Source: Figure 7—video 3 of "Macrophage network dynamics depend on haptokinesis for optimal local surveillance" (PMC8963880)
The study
The authors grow mouse bone marrow-derived macrophages (BMDMs), embed them in 3D matrigel, and test how cell shape, motility and integrin adhesion receptors relate to how a population of macrophages surveys its surroundings.

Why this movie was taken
It is part of the dead-cell removal (efferocytosis) assay. Two panels side by side: left, wild-type (WT) BMDMs; right, Itgb1-/- BMDMs, which lack β1 integrins. Both are mixed in the gel with aged, dying mouse neutrophils labelled with pHrodo-Red, a pH-sensitive dye (red). The macrophages are unstained and seen only in the grey phase-contrast image, over which the red fluorescence is laid. Incucyte S3 system, 20× objective; the methods give one image every 15 min; this recording covers 23 h. No scale bar or running clock is visible in the frames supplied. The movie opens with a title card.

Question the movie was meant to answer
How do macrophages of each genotype look and behave over time, and what happens to the red-labelled neutrophils around them?

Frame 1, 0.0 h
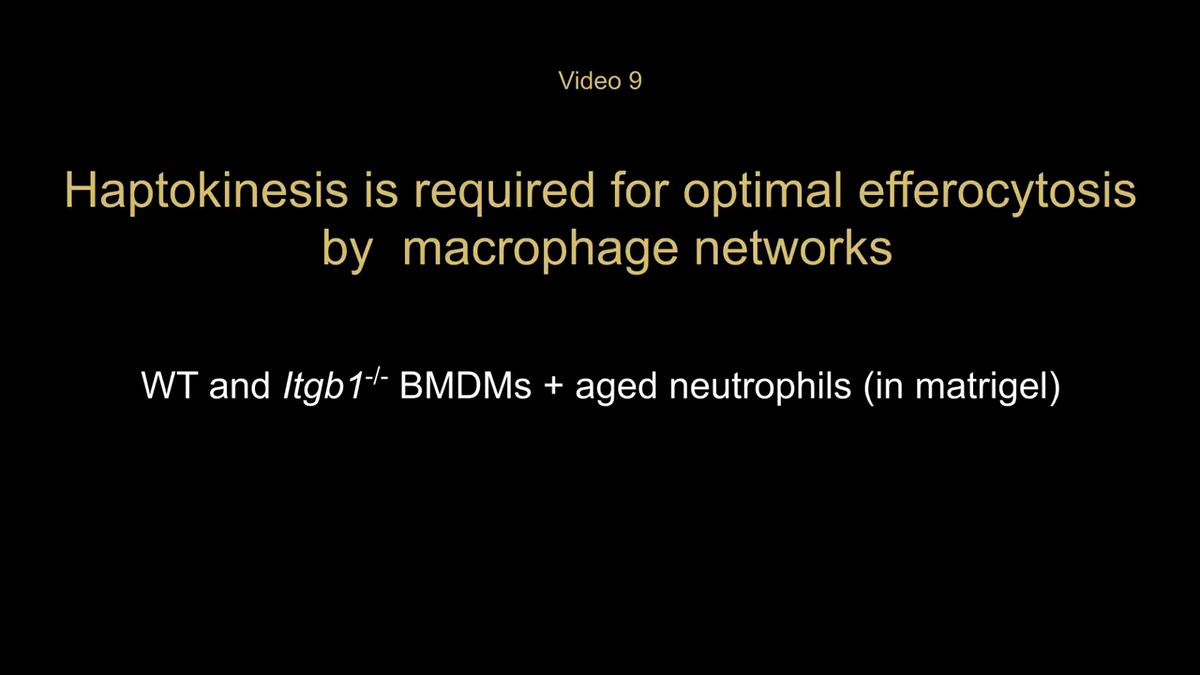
Macrophages clear dying cells by efferocytosis: they recognise "eat-me" signals such as exposed phosphatidylserine, wrap the corpse in an actin-driven cup and digest it in a phagosome that acidifies and fuses with lysosomes. Aged neutrophils are natural prey, because they die within hours to a day or so and, if not removed, can burst and inflame tissue. In this gel neither partner is carried by flow, so a macrophage must reach a corpse by extending processes or by crawling. β1 integrins pair with α subunits to bind laminin and collagen IV, both abundant in matrigel, and couple that grip to actomyosin. Adhesion-dependent movement of this kind is haptokinesis; cells without it can sometimes move in an amoeboid way. Deleting Itgb1 therefore tests whether grip on the matrix limits clearance, probably by limiting reach, although an effect on engulfment itself would also have to be considered. pHrodo-Red brightens as pH falls, so strong signal inside a macrophage would suggest a corpse in an acid phagosome, while dim signal may come from neutrophils not yet eaten.

No cells are visible yet: the title card names the two genotypes and states the authors' conclusion, so the starting shapes, spacing and neutrophil load remain unknown.

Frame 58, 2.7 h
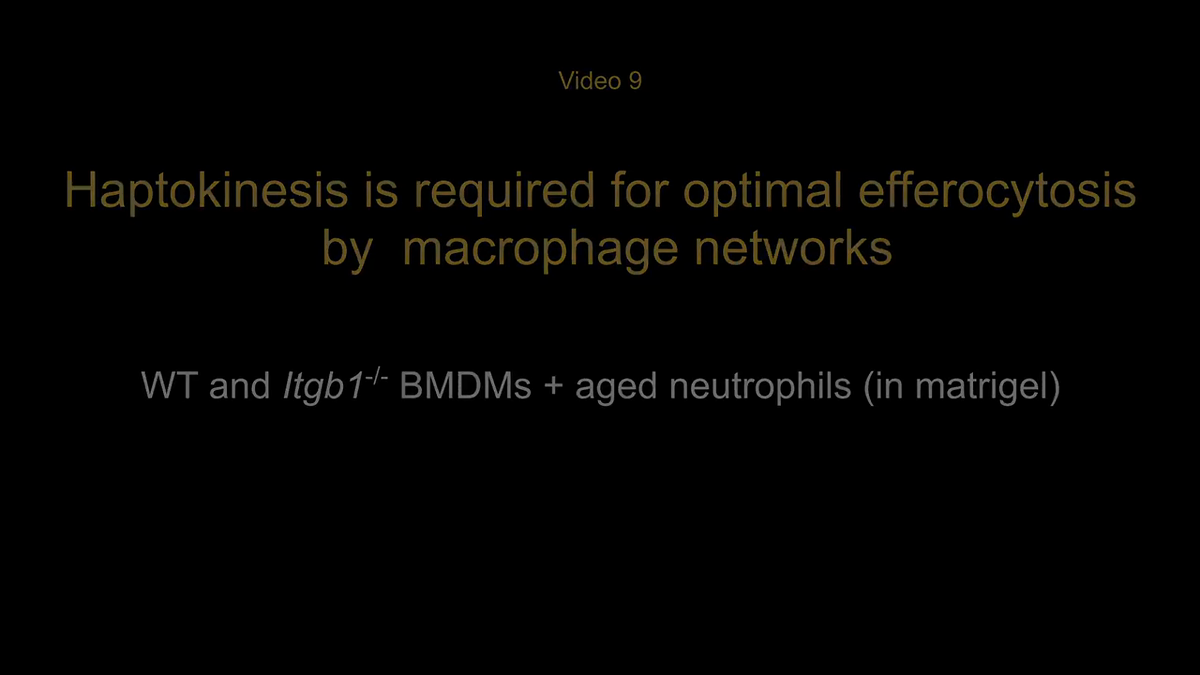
The macrophages and neutrophils are still out of view, because the title card is only fading out, so this interval shows nothing about reach, engulfment or phagosome acidification in either genotype. The 2.7 h label is worked out from frame number and includes title frames, so it does not measure how long the cells have been together; durations will have to be judged from the recorded images, one every 15 min.

When the cells appear, their first view will matter as a baseline. Macrophages that have already spread, or pHrodo signal already inside them, would mean that adhesion or uptake began before imaging. A similar neutrophil load and macrophage density in both panels would be needed before any later difference in clearance could be put down to the loss of β1 integrins.

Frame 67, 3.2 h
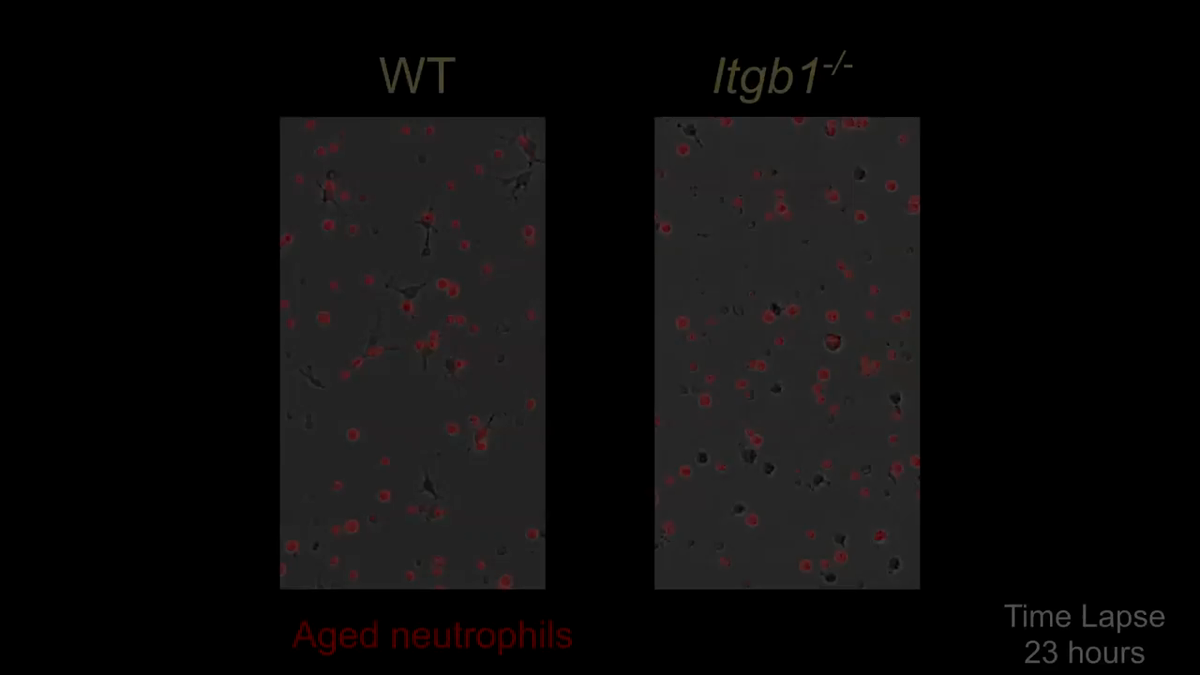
The wild-type macrophages have already gripped the gel when they first come into view: many are stretched or branched, with thin processes, and several touch pHrodo-labelled neutrophils. Most *Itgb1*-/- macrophages are compact and rounded, though a few have short protrusions. This fits loss of β1-dependent anchorage: without sites for actomyosin to pull against the matrix, cortical tension probably keeps the cell round. Because the difference is present at first view, spreading began before this frame.

The two gels start out fairly matched: each field holds about 60 to 70 scattered labelled bodies, mostly neutrophils, and roughly a dozen or slightly more recognisable macrophages. Most labelled neutrophils are separate round cells, so pHrodo is visible before uptake and its presence alone does not report engulfment. One larger *Itgb1*-/- cell carries signal over its body, perhaps an early meal, but a neutrophil lying above or below it would look the same. The panels are still fading in, so dimness says nothing about phagosome pH.

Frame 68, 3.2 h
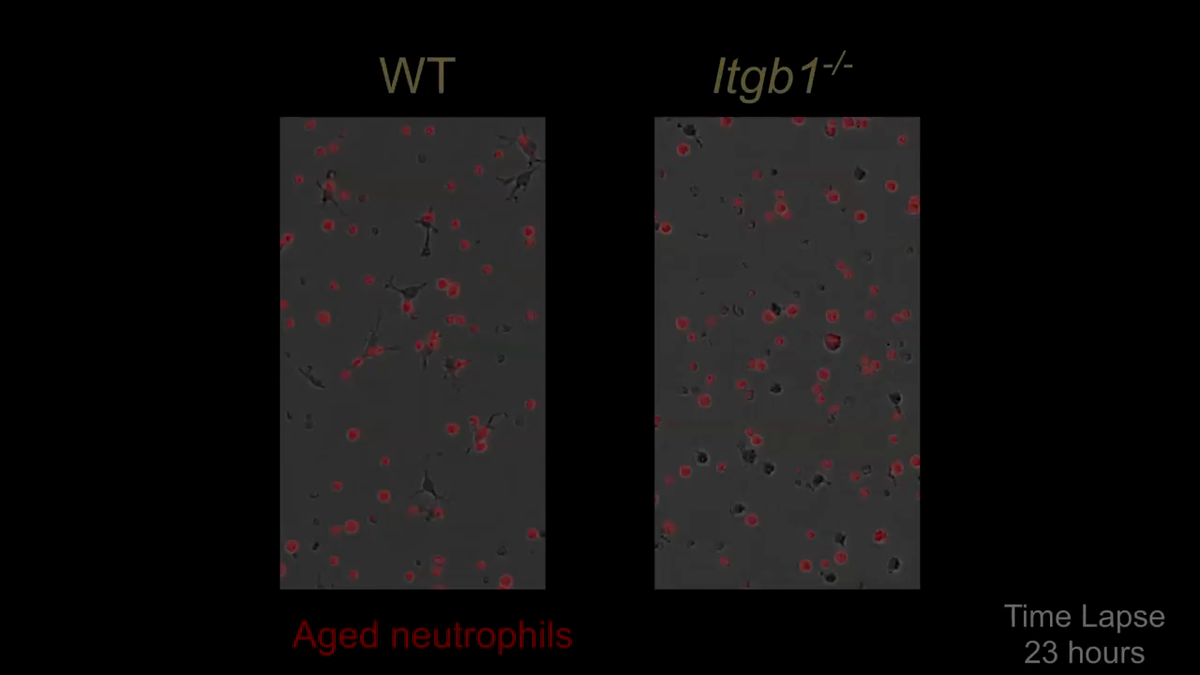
Neither macrophage population has moved, spread or taken up a neutrophil, because the cells are the same still image growing brighter. In the knockout gel, the rounded macrophages and their few short protrusions keep their places, and one sits against two neutrophils, both separate round cells. With no recording time passed, that contact does not yet test whether the cell can engulf. The wild-type macrophages remain anchored and branched beside their neutrophils; their fine processes look clearer only through the fade-in. The rise in pHrodo signal, in isolated neutrophils too, follows the same fade-in and does not show acidification.

The large *Itgb1*-/- cell shows uneven signal within its dark outline more clearly. An early meal would look like this, and would mean engulfment is possible without β1 integrins, but so would an overlapping neutrophil. The next test is whether wild-type processes gather distant neutrophils while knockout cells handle only those they already touch.

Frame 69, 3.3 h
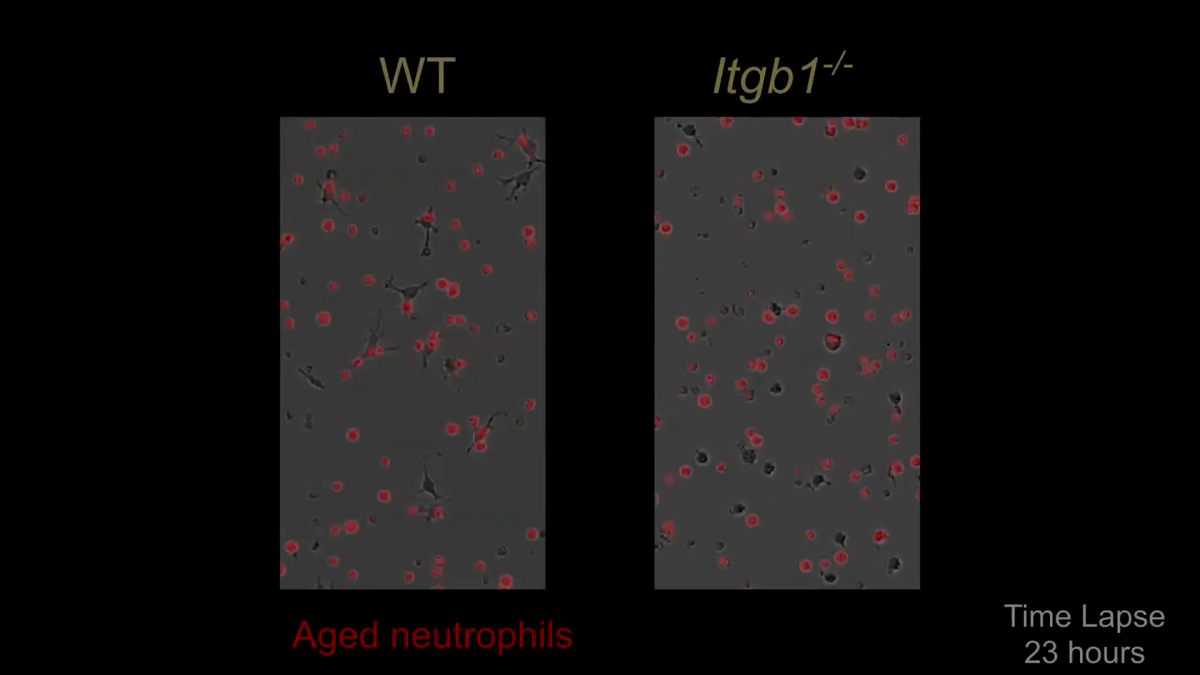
Neither macrophage population visibly moved, spread or took up a neutrophil in this interval. In the knockout gel, the macrophage flanked by two neutrophils still holds both as separate round cells, and the large cell keeps its patchy pHrodo signal. The wild-type macrophages keep their branched shapes and the same neutrophil contacts. Signal rises in isolated neutrophils as well as touched ones, in step with the continuing fade-in of one still view, so it does not report phagosome acidification.

The starting layout does show what clearance will require. Many neutrophils lie several cell widths from any macrophage in both gels. The wild-type cells' long processes already cover some of those gaps, whereas the compact *Itgb1*-/- cells would probably have to crawl, or be limited to neighbours they already touch.

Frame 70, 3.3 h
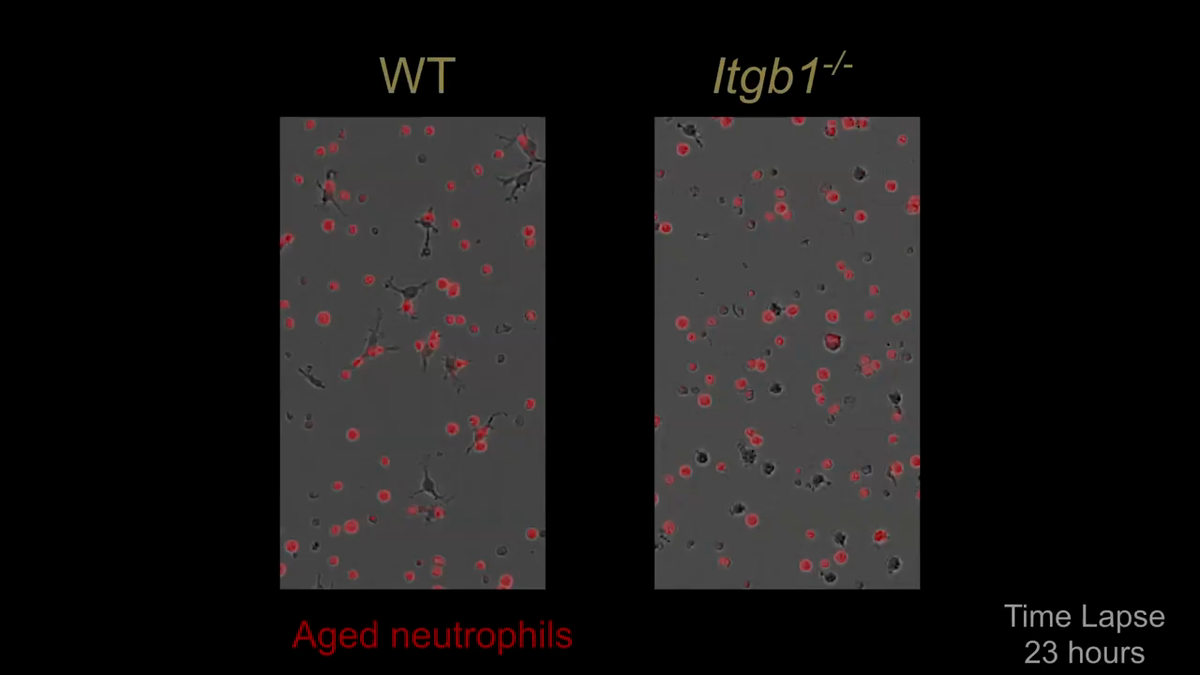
Neither macrophage population changed shape, moved or took up a neutrophil here. The wild-type cells keep their branches and neutrophil contacts, and the rounded *Itgb1*-/- cells stay in place, one still flanked by two separate neutrophils. pHrodo brightens along with the grey background as the panels fade in, so this is not acidification, and little or no recording time has probably passed.

The clearer view does show a mixed population in the knockout gel. Besides dark, rough-edged cells that are probably macrophages, there are small, pale, round bodies with little or no pHrodo, which may be poorly labelled neutrophils, dead cells or fragments. Similar bodies lie in the wild-type gel. Not every compact unlabelled object should therefore be counted as a rounded macrophage. The large knockout cell still has patchy signal inside an irregular dark rim, consistent with an early meal but not proof of one.

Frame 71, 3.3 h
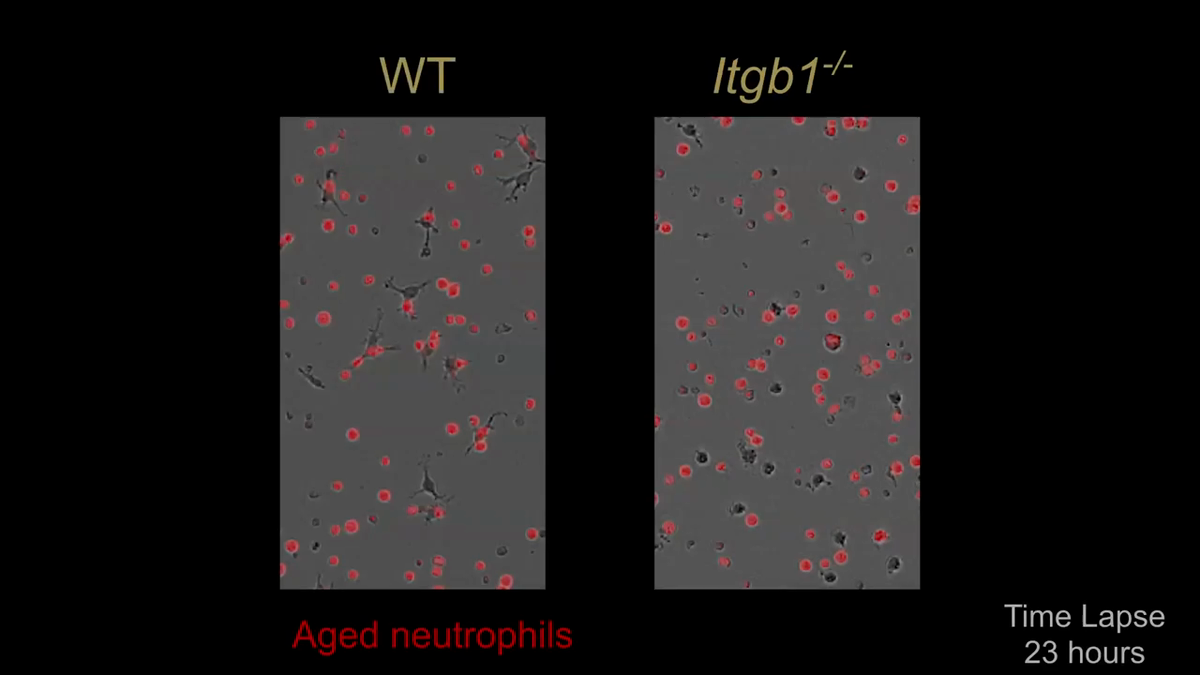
Neither macrophage population moved, extended a process or engulfed a neutrophil here. Every cell keeps its place and outline, and pHrodo brightens only with the last of the fade-in, so probably little or no recording time has passed.

The now clearer starting state shows that wild-type macrophages already have more contact with prey: several carry two or more labelled neutrophils against the body or along a process, whereas many dark, rounded *Itgb1*-/- cells touch none. Earlier reach and capture by β1-anchored processes could produce this, but a larger, spread cell would also overlap more neutrophils by chance. Small neutrophil clusters also occur in the knockout gel, some with no obvious macrophage beside them, so clustering alone does not show gathering. Isolated neutrophils already differ in size and pHrodo brightness, perhaps through focal depth, dye loading or stage of death, so uptake must be judged by following individual corpses into a macrophage.

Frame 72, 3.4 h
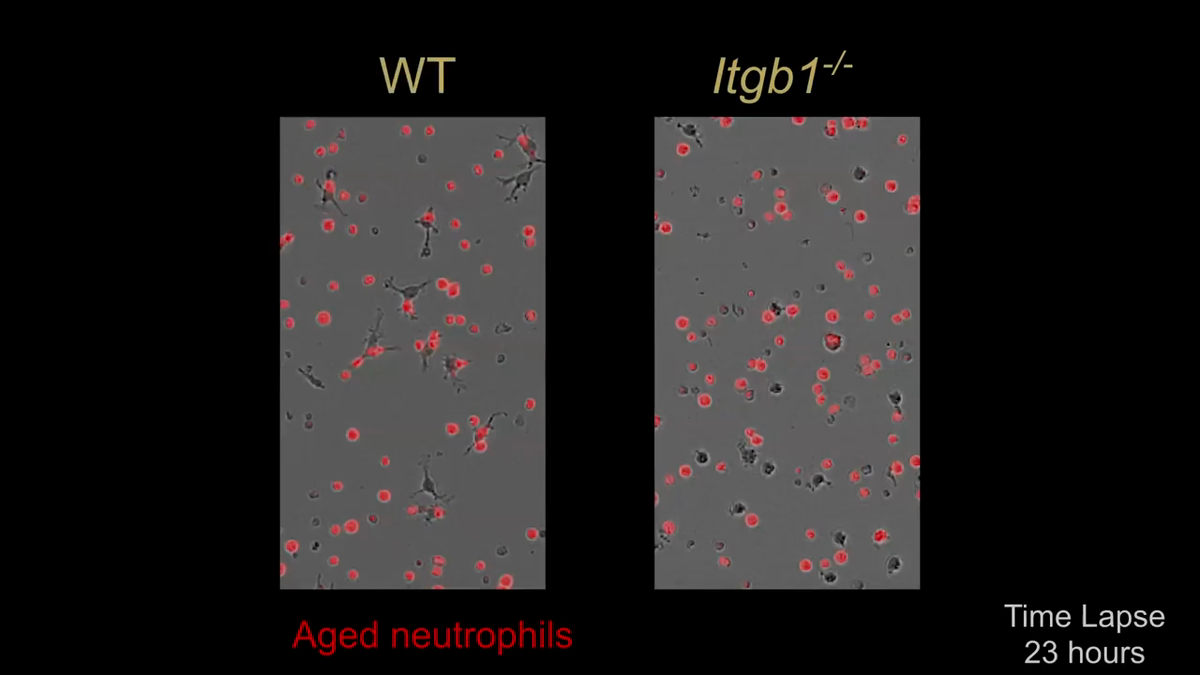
Neither macrophage population moved, reached out or took up a neutrophil here. Each wild-type branch and each rounded *Itgb1*-/- cell keeps its place, and the knockout macrophage between two neutrophils still has both outside its body. The slight rise in pHrodo comes with the grey background, so it is the end of the fade-in rather than acidification, and this view can serve as the starting state.

At full contrast, a few *Itgb1*-/- macrophages show short, knobbly or tapered protrusions, about a cell width long or less. Losing β1 integrins has therefore not abolished protrusion in every cell. Actin can push the membrane out without strong anchorage, and other integrins, such as the β2 family that macrophages carry, might give some grip. What these cells lack is long, branched extension, which probably needs attachment to hold and pull against. Whether their short protrusions can capture prey is still untested.

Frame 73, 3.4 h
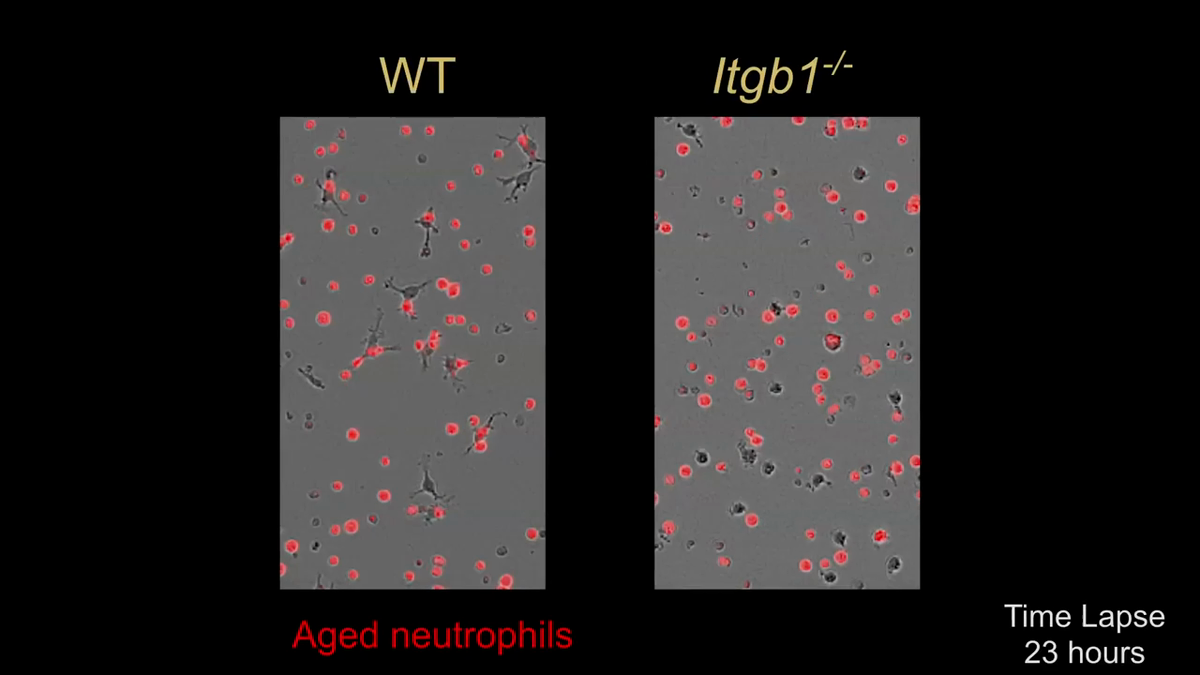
Neither macrophage population moved, extended a process or engulfed a neutrophil here. Every wild-type branch, rounded *Itgb1*-/- cell and labelled neutrophil keeps its place, and the faint further brightening is shared by the whole picture, so it does not report acidification. Probably little or no recording time has passed.

The held view does show that some short knockout protrusions already meet prey: one dark macrophage is joined to a labelled neutrophil by a stubby neck, and the cell between two neutrophils points a short process at one of them. Contact therefore does not strictly need β1 integrins, although these neutrophils may simply have settled nearby. Such pairs can help separate two possible defects. If these corpses are later drawn in while distant ones remain, the loss is probably mainly of reach; if they stay outside despite lasting contact, capture or engulfment may be impaired too.

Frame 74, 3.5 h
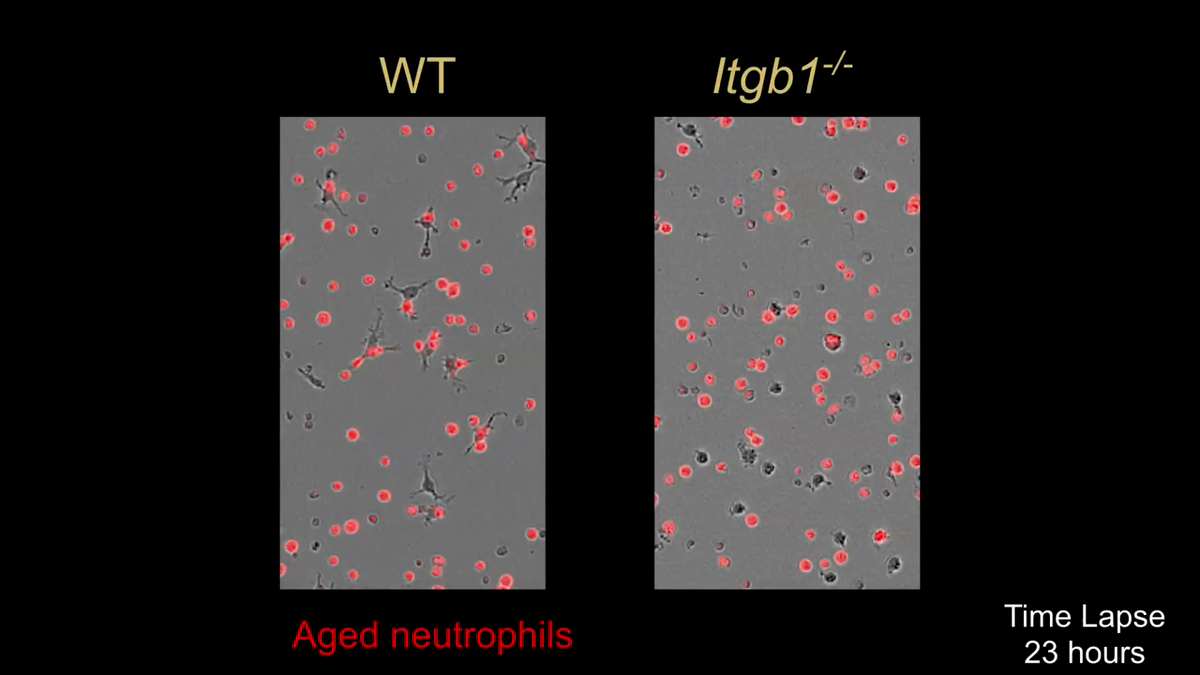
Neither macrophage population moved, changed shape or took up a neutrophil here. The *Itgb1*-/- cell between two neutrophils, the one joined to its prey by a stubby neck, and every wild-type branch keep their positions, and pHrodo is unchanged in free and touched neutrophils alike. The fine detail is identical too, so this is probably still the held first image, and the stillness says nothing about motility or failed engulfment.

The wild-type starting state may already include some uptake. In a few branched macrophages, pHrodo follows the body or the base of a process in irregular patches rather than clean discs, as expected if corpses were being deformed or digested inside, although overlapping neutrophils could look the same. In other macrophages, a corpse is engulfed within minutes, so at one image every 15 min the cup itself may be missed, and uptake will have to be inferred from corpses that vanish into a cell or move with it.

